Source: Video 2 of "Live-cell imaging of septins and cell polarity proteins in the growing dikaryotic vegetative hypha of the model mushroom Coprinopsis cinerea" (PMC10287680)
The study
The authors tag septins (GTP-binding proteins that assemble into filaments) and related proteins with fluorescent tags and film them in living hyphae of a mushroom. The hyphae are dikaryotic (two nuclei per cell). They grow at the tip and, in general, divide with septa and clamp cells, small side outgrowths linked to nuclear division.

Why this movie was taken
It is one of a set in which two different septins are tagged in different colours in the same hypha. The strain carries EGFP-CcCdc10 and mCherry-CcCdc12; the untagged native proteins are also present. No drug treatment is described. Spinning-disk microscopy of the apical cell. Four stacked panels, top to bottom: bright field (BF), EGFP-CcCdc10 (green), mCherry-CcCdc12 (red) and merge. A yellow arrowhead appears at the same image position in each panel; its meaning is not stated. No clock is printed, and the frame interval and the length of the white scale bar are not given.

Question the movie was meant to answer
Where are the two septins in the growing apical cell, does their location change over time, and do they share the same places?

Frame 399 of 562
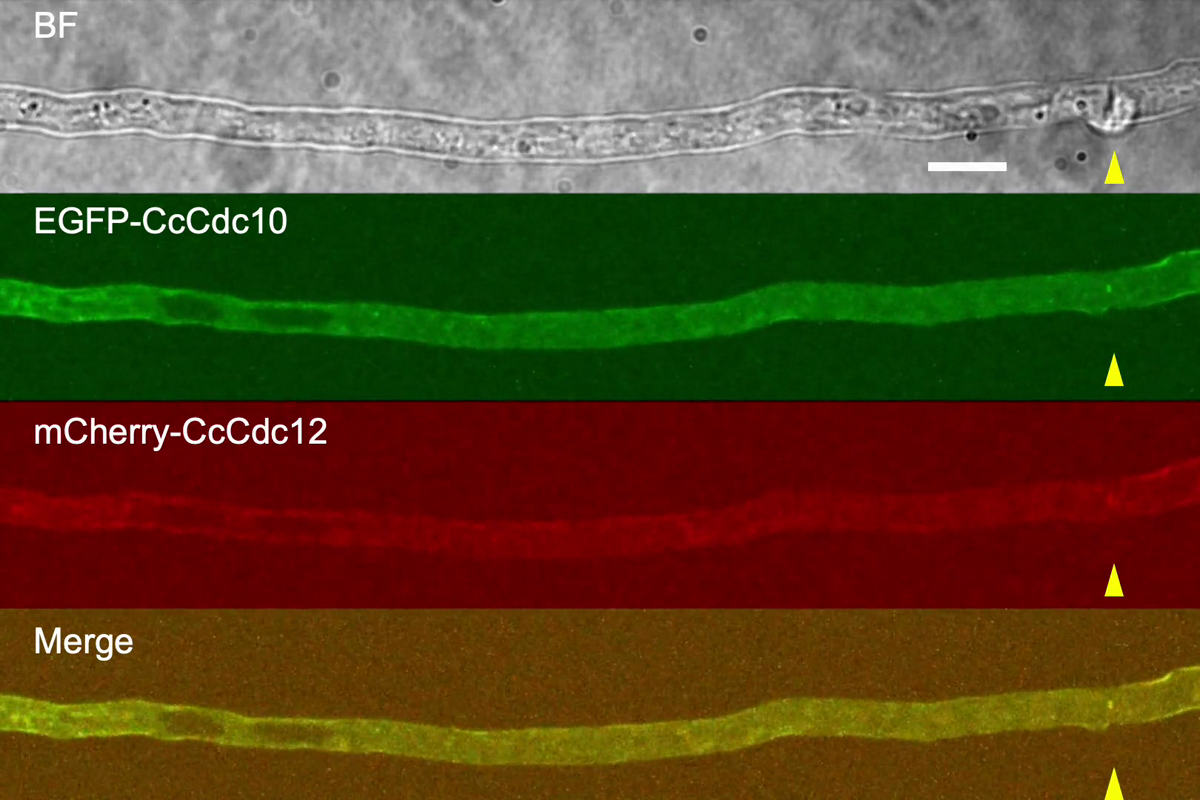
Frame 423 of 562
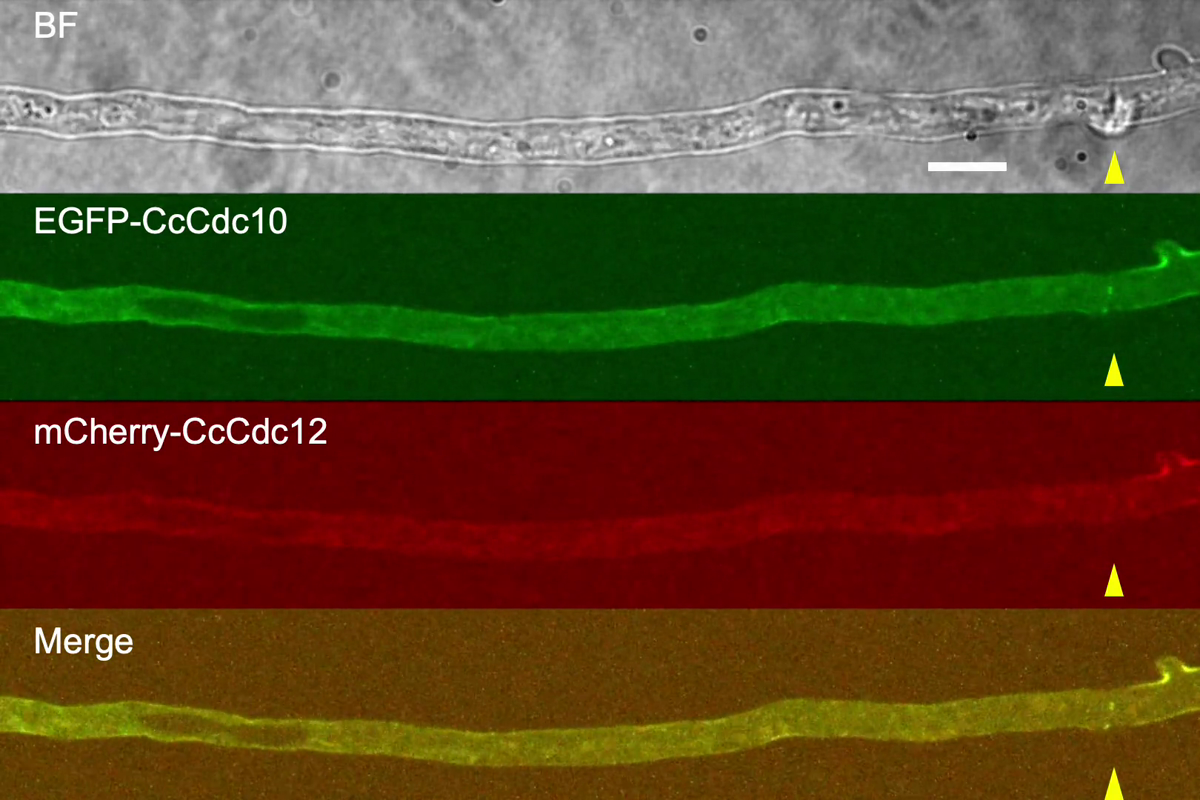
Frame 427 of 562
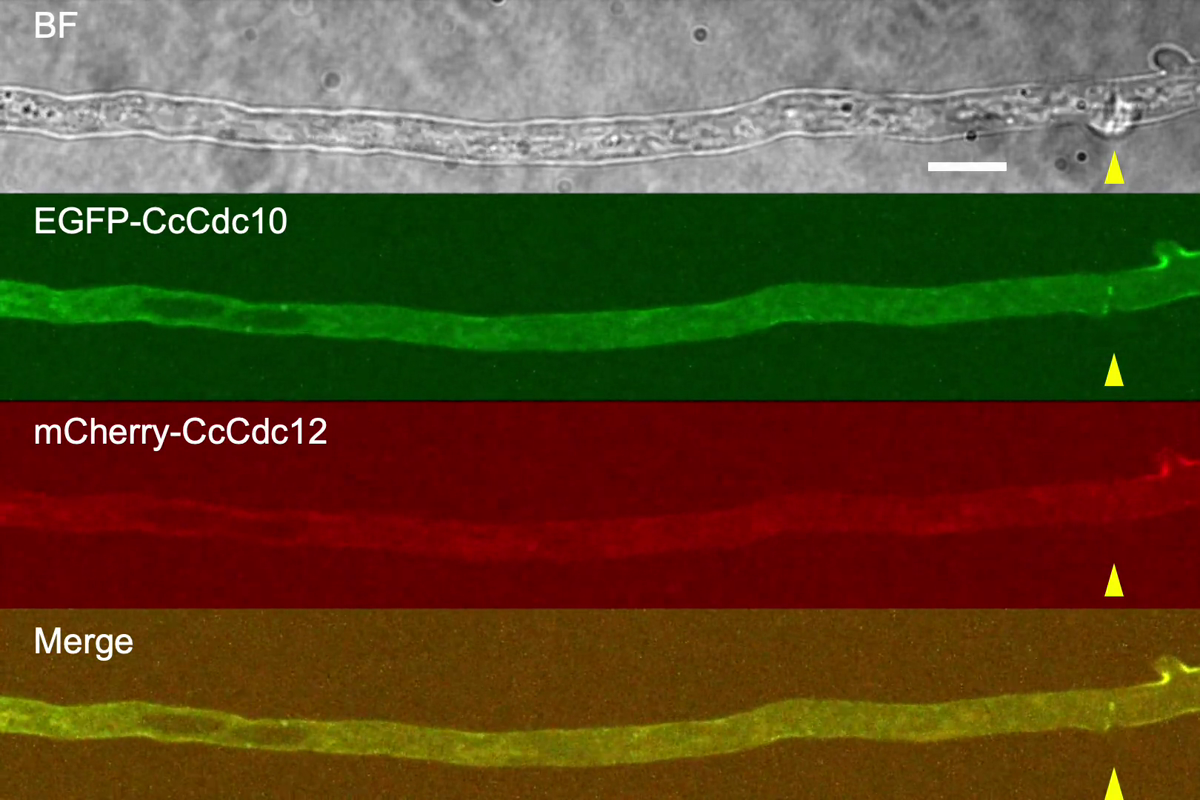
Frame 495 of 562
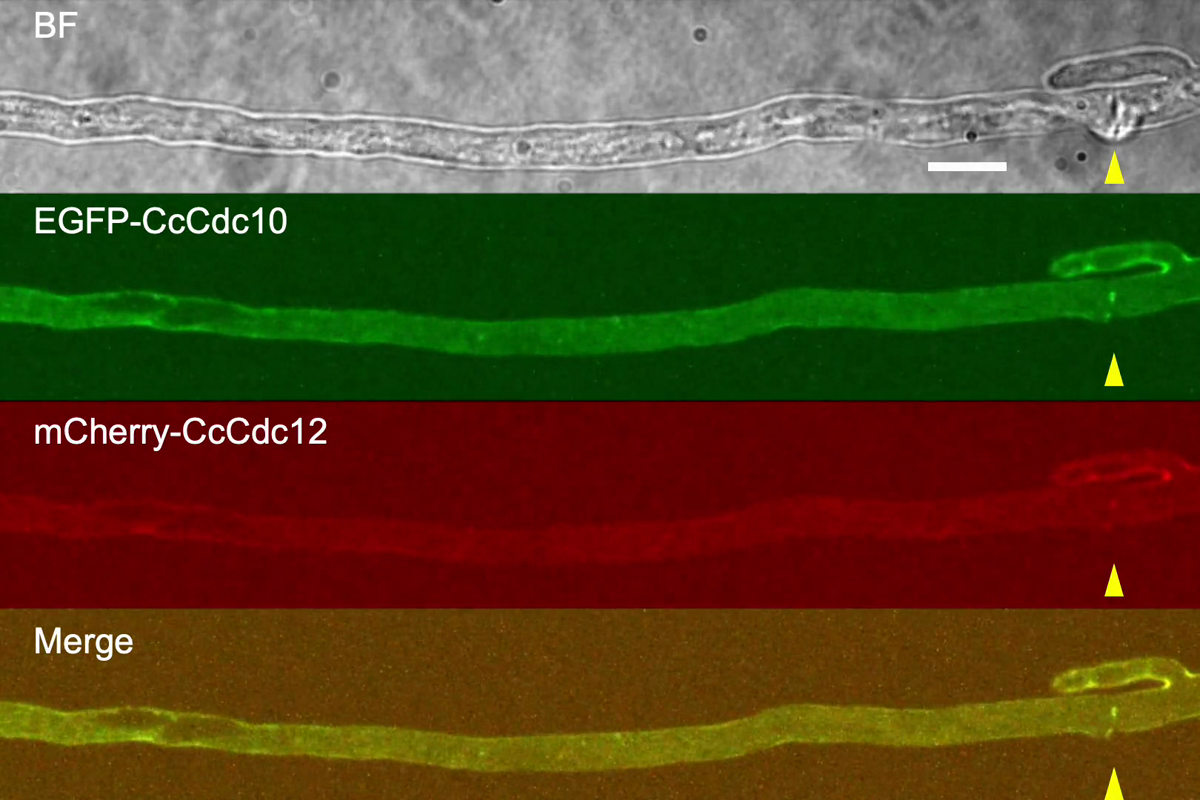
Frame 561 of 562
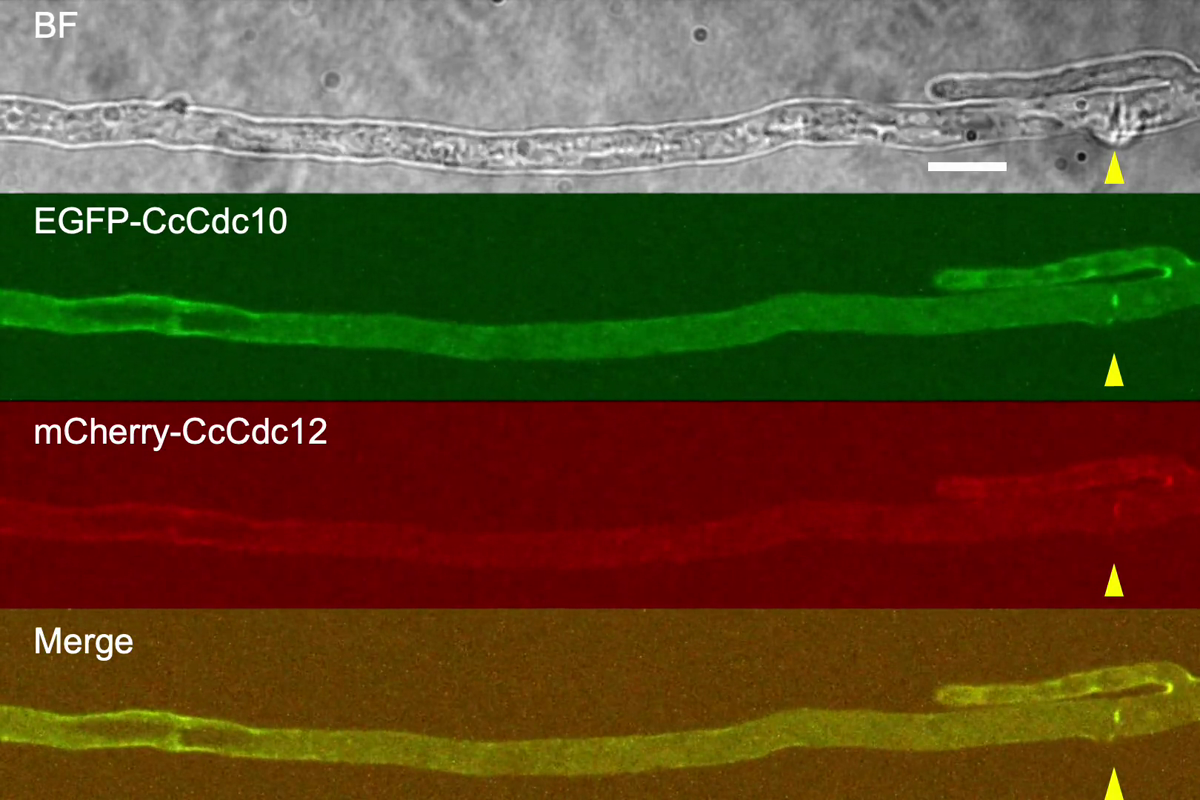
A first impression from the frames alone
A second clamp cell may be starting where the two nuclei have stopped, so the movie may span nearly a full cycle. Seen: in bright field at frames 545 and 561 a small dark bump lies on the hyphal wall, and I cannot find it at frame 530 or earlier. It sits next to the two septin-free bodies, which have stopped, come together or overlapped, and grown to about 9-12 µm. EGFP-CcCdc10 is bright between them and along the nearby cortex. This repeats the order before the first clamp: paired bodies halt, septin marks the flank, a bulge appears (about frame 130). Inference: the gap between the two bulges is roughly 410 frames, about 85 min at 12-13 s per movie frame. If the unseen tip kept its earlier rate, the new bump would be about 100 µm behind it, close to the roughly 110 µm between tip and first clamp. That would fit clamp placement at a set distance from the tip or a set cell length. My notes read the stop only as intermittent nuclear movement and missed the bump. It could instead be debris on the wall or an ordinary branch.

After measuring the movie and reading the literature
A second clamp cell probably starts as filming ends
In the last 40 or so frames the growing mushroom cell pushes out a second small wall bump between its two paired nuclei, which is most likely the start of its next clamp cell, an event the source paper already describes in general.

A dikaryotic hypha makes a clamp cell when its two nuclei divide together. The first reader suspected that a bump at the end of this movie is the next clamp.

What went against it comes first. Mitosis and a septum cannot be tested, because the movie ends about 35-40 frames after the bump begins. The test for a septin band at its base was run and did not support one. Cortical EGFP-CcCdc10 rises at the bump (63 to 106), but also beside both dark bodies (43 to 94 and 45 to 77), and the upper-to-lower bias of a control stretch tip-ward of them rises as much as that of the bump (1.34 against 1.15 at most). An earlier, narrower measure suggested a local bias; I withdraw it. The first clamp reached a ratio of 2.7, though at a later stage.

The bump itself is real, 1 in 1 hypha. After registration the upper wall is flat to frame 516, lifts at 520-528 and stands 13.8 px out by 560, while other wall stretches vary by less than 1 px and the opposite wall by at most 1.2 px. The wall domes outward and nothing arrives from outside. It sits between the two septin-free bodies, which have slowed and paired and which the paper takes to be nuclei. Its peak shifts slightly rearward, the direction in which clamps grow.

A second bulge between paired bodies appears in 2 of 4 other movies opened, Movies 3 and 13. Only Movie 13 clearly reaches a septin ring; in Movie 3 the bulge stays small. The second clamp is on the opposite side in 2 of 3 hyphae, so side switching is not a rule.

The best reading is the start of the next clamp, about 90% likely, with a side branch the main rival. This is a statement about one hypha; the cause is untested.

The idea of a set tip-to-clamp distance has no direct measurement, since the tip leaves the field near frame 230. Extrapolation gives 832 px against about 850 px for the first clamp, but across about 300 unseen frames. In Movies 3 and 13 the tips seem to leave the focal plane. The frame interval is not stated and about 40% of frame steps are repeats, so the 85 minutes cannot be checked.

The source paper states that the clamp protrusion starts between the two nuclei, citing this movie, and shows it in Figs 4-6. It does not mention this second bump. The reader caught an ordinary, already described event.

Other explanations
Ordinary side branch, about 6%: the weak septin localisation leaves room for it; against it, the paper says branches arise behind the clamp and this bump is in the apical cell between the two bodies. Debris on the wall, about 2%: the bright wall line itself lifts smoothly and nothing arrives. Focus or drift artefact, about 2%: adjacent and opposite wall flat after registration, bead still. A clamp that stalls is a possible outcome rather than a rival: in Movie 3 the second bulge stays small and no clear septin ring is seen to frame 1123. A fixed tip-to-clamp distance cannot be tested in any opened movie: in Movies 3 and 13 an out-of-focus hypha begins where the in-focus tip halts, probably the same hypha leaving the plane.

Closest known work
PMC10287680 (source, opened): same kind of event, same position between nuclei, same strain; it does not point out this second instance. PMC10671879 (opened at passages): Schizophyllum commune, clamp development tied to synchronous division in the tip cell; no septins and no interval in the passages read. PMC8950801 (opened at passages): review linking nuclear division and septation; no clamp spacing in the passages read. What is left as new is only that this movie contains a second start, 1 of 1 hypha. Searches do not cover older closed literature.

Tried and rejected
Difference-from-reference test: failed because the hypha drifts, bump and controls rose alike; replaced by wall tracing. First cortex script spoiled by the panel label. Second cortex script gave a ratio of 1.26 at the site against 1.0 at the rear control, but it sampled only the gap between the bodies; the better test along the traced wall with a front control does not support a site-specific septin bias, so I withdraw that claim. Automatic detection of the dark bodies missed visible ones late in the movie. Halted tips in Movies 3 and 13 as a test of a distance rule: dropped, the hyphae seem to leave the focal plane. Side switching: seen here and in Movie 13, not in Movie 3 (2 of 3), so not a rule.

